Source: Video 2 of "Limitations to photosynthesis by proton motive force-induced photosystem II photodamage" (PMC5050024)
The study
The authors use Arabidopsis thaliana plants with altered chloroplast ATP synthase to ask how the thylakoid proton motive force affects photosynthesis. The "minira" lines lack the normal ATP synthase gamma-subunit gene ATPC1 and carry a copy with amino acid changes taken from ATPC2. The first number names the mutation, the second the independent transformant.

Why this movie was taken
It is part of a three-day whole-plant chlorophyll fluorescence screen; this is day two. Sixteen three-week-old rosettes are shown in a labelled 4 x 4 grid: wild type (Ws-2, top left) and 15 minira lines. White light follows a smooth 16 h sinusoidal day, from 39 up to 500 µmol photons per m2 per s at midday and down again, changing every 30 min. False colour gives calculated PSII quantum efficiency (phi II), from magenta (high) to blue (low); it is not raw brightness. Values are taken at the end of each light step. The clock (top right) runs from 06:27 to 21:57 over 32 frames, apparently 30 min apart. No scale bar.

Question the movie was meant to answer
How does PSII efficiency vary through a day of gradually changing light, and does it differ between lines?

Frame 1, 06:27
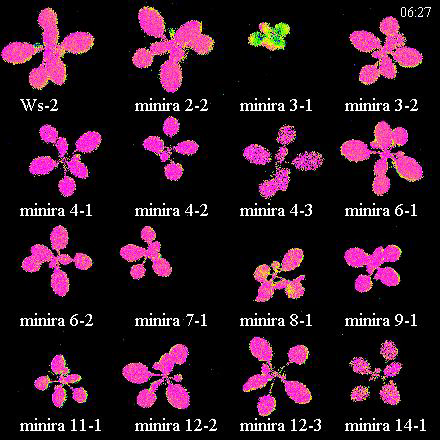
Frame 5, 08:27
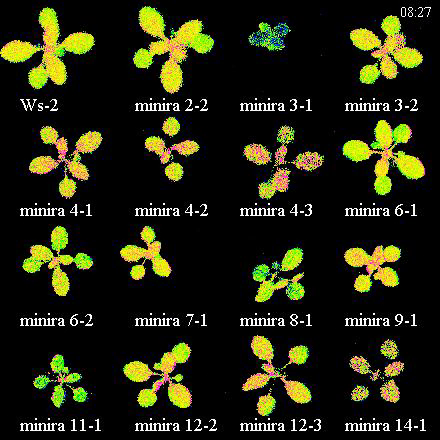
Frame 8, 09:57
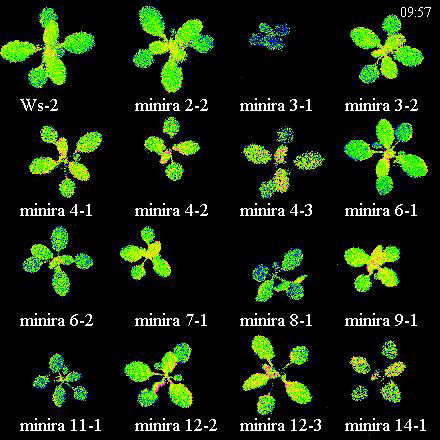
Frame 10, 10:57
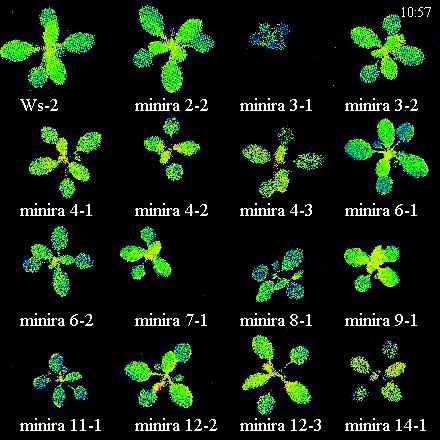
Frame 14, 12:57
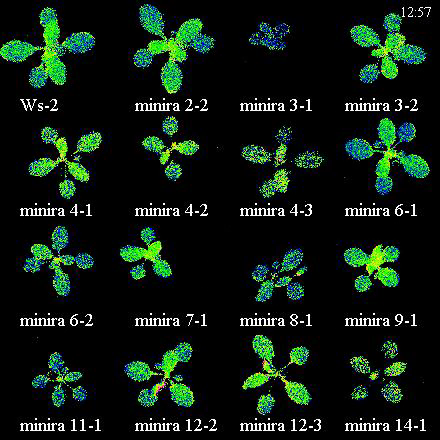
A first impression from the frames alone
Minira 11-1 starts near wild type but ends the day clearly less efficient, and the gap to its own morning values widens as light dims. Seen: at 06:27 phi II in 11-1 is close to Ws-2. It separates by about 07:57-08:27, stays low through midday, and at 21:57 is still clearly below both Ws-2 and its own dawn value, in inner and outer leaves. At the presumed matched pair 09:57/18:27 the carry-over is small; at 06:27/21:57 it is large. Known: slow proton efflux should raise qE mainly in bright light and relax in dim light, so a deficit that grows as light falls is not the simple expectation. Earlier notes record that companion qE and qI in 11-1 are back to wild-type levels by dusk. Inference: PSII centres stay closed without quenching, through a reduced plastoquinone pool, weak sinks late in the day, b6f restriction, or PSII damage that does not quench. Part of the widening could simply come from phi II being more sensitive to light at low intensity. One plant only.

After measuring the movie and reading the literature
Slow-ATP-synthase plant ends its day less efficient
One plant whose chloroplast ATP synthase lets protons out slowly begins a bright day using light almost as well as a normal plant, but at the same dim light in the evening it uses light clearly less well, and two of its four measured leaves are still below par the next morning.

The tests that would settle the cause (evening qL, dark Fv/Fm, ECS decay, P700, zeaxanthin, a sibling line) do not exist in this material, so what follows is a confirmed pattern with an untested mechanism.

Minira 11-1 carries a changed ATP synthase that lets protons out about half as fast as normal and has the highest light-driven pmf of the set. Does a bright day leave it less efficient in the evening? It does. The light programme is a mirror image, so first and last frames are a fair pair at 39 µmol. 11-1 shifts most of 16 plants while Ws-2 nearly retraces. Calibrated, it loses 0.08 at 39 and 0.12 at 80 µmol, in 4 of 4 leaves, outer ones most. The paper's replicate means agree, 0.68 to 0.56. The loss repeats on day 3 and is absent at constant 100 µmol. It is not unique: 3 of 16 plants (11-1, 8-1, 3-1) lose over 0.05. The gap to wild type actually narrows in dim light; only the gap to its own morning grows.

The first reader's reasoning is half right. qE is not normal by dusk: evening qE exceeds the morning's at the four dimmest of eight steps, although it is lower at the four brighter ones. qI is back. A rough calculation says quenching explains about a tenth of the loss at 39 µmol and a third at 80; the rest needs closed or inactive centres. Ws-2 also loses some openness, but less. Fig 4 supports this: 11-1 has the lowest qL in brighter light, though not at 100 µmol. Next dawn 2 of 4 leaves remain low (0.63-0.65), while two have recovered, which weakly favours slow repair over a reversible sink or plastoquinone limit. If Fm was renewed each dawn, qI would miss this.

Slow proton efflux is not shown to be the general cause: only 2 of the 4 lowest-gH+ lines show the dusk loss, and 8-1, with near normal gH+, does too. 11-1 has no sibling here.

The source paper plots the pattern in Fig 2-figsupp 3 and I found no comment on it. It states that each mutant's qE-LEF data 'followed similar curves'; in 11-1 evening qE is higher at 4 of 4 matched LEF values, with no split in Ws-2. That discrepancy is what is left as new. Afternoon PSII loss with slow proton efflux is known in Vanilla, and slow PSII recovery in Arabidopsis.

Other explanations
1) Prolonged qE alone (slow lumen relaxation or retained zeaxanthin). For: at 4 of 4 matched LEF values evening qE exceeds morning qE (LEF 40: 1.27/0.67; 55: 1.75/0.97; 66: 2.16/1.39; 77: 2.46/2.00), Ws-2 shows no such loop at 4 of 4. Against: too small at 39 µmol; part of this loop simply follows from lower LEF at equal light. Sole cause 15%; contributor likely.
2) Late-day sink limitation or reduced plastoquinone, reversible. For: would close centres without qI; 2 of 4 leaves recovered overnight. Against: 2 of 4 did not. Sole cause 20%.
3) Cytochrome b6f restriction by high pmf. For: low qL. Against: P700+ reduction was measured only in 3-1 and 14-1 and read by the authors as not strongly slowed. Untested in 11-1; about 10% as sole cause.
4) Greater sensitivity of phi II at low light: explains part of the 'widening', cannot create a loop at identical light. Rejected as sole cause.
5) Display, registration or unequal light: light table symmetric, Ws-2 retraces, leaf interiors and n>=3 means agree. Under 3%.
6) Size or growth: day 1 flat; similarly small 14-1 changes only +0.011 in hue. Under 5%.
7) Effect of this transformant rather than the mutation: no sibling of 11-1 is present; not testable.

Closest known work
Nearest: PMC5050024 (opened; source) plots this loss for the same line. Left as new: only the reading that the evening limb departs from a single qE-LEF curve, is mostly not explained by qE+qI at 39 µmol, and is still present in 2 of 4 leaves next dawn.
PMC9139848 (opened passages; Vanilla, CAM): afternoon PSII yield drop with lower gH+ and higher NPQ. Same: afternoon loss tied to slow proton efflux. Differs: CAM carbon shortage, no mutant, no dim-light dusk test.
PMC5413553 (opened passages; cfq, fast ATP synthase): progressive phi II and qL loss in fluctuating light from a downstream block. Differs: opposite gH+ change.
PMC6885522 (opened passages): Arabidopsis Fv/Fm incompletely recovered 4 h after moderate high light. Differs: wild type, stronger light.
PMC4950474 (not opened, search listing only): midday PSII inhibition and afternoon repair in tropical trees.

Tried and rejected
Dusk loss tracking midday phi II over 16 plants: no, Spearman 0.13, p = 0.63. Dusk loss tracking low gH+: not consistent, 14-1 and 12-2 lose only about 0.001-0.002 at 39 µmol while 8-1 loses 0.061. qE and qI movies as evening controls: unusable. Premise that qE is back to wild type by dusk: rejected by figsupp 3E. Overnight carry-over is weaker than it first looked: 2 of 4 leaves, one plant, and the day 3 dawn value follows 18 min of light instead of 28 min, though Ws-2 barely changes (0.722 to 0.718). Hue is unreliable above 0.72 and near blue. The openness estimate gives Ws-2 1.08 at dawn, so only ratios are used; Ws-2's own ratio is 0.96, 0.85, 0.93, 0.92 at 39-167 µmol, so some of the evening fall is not specific to 11-1.

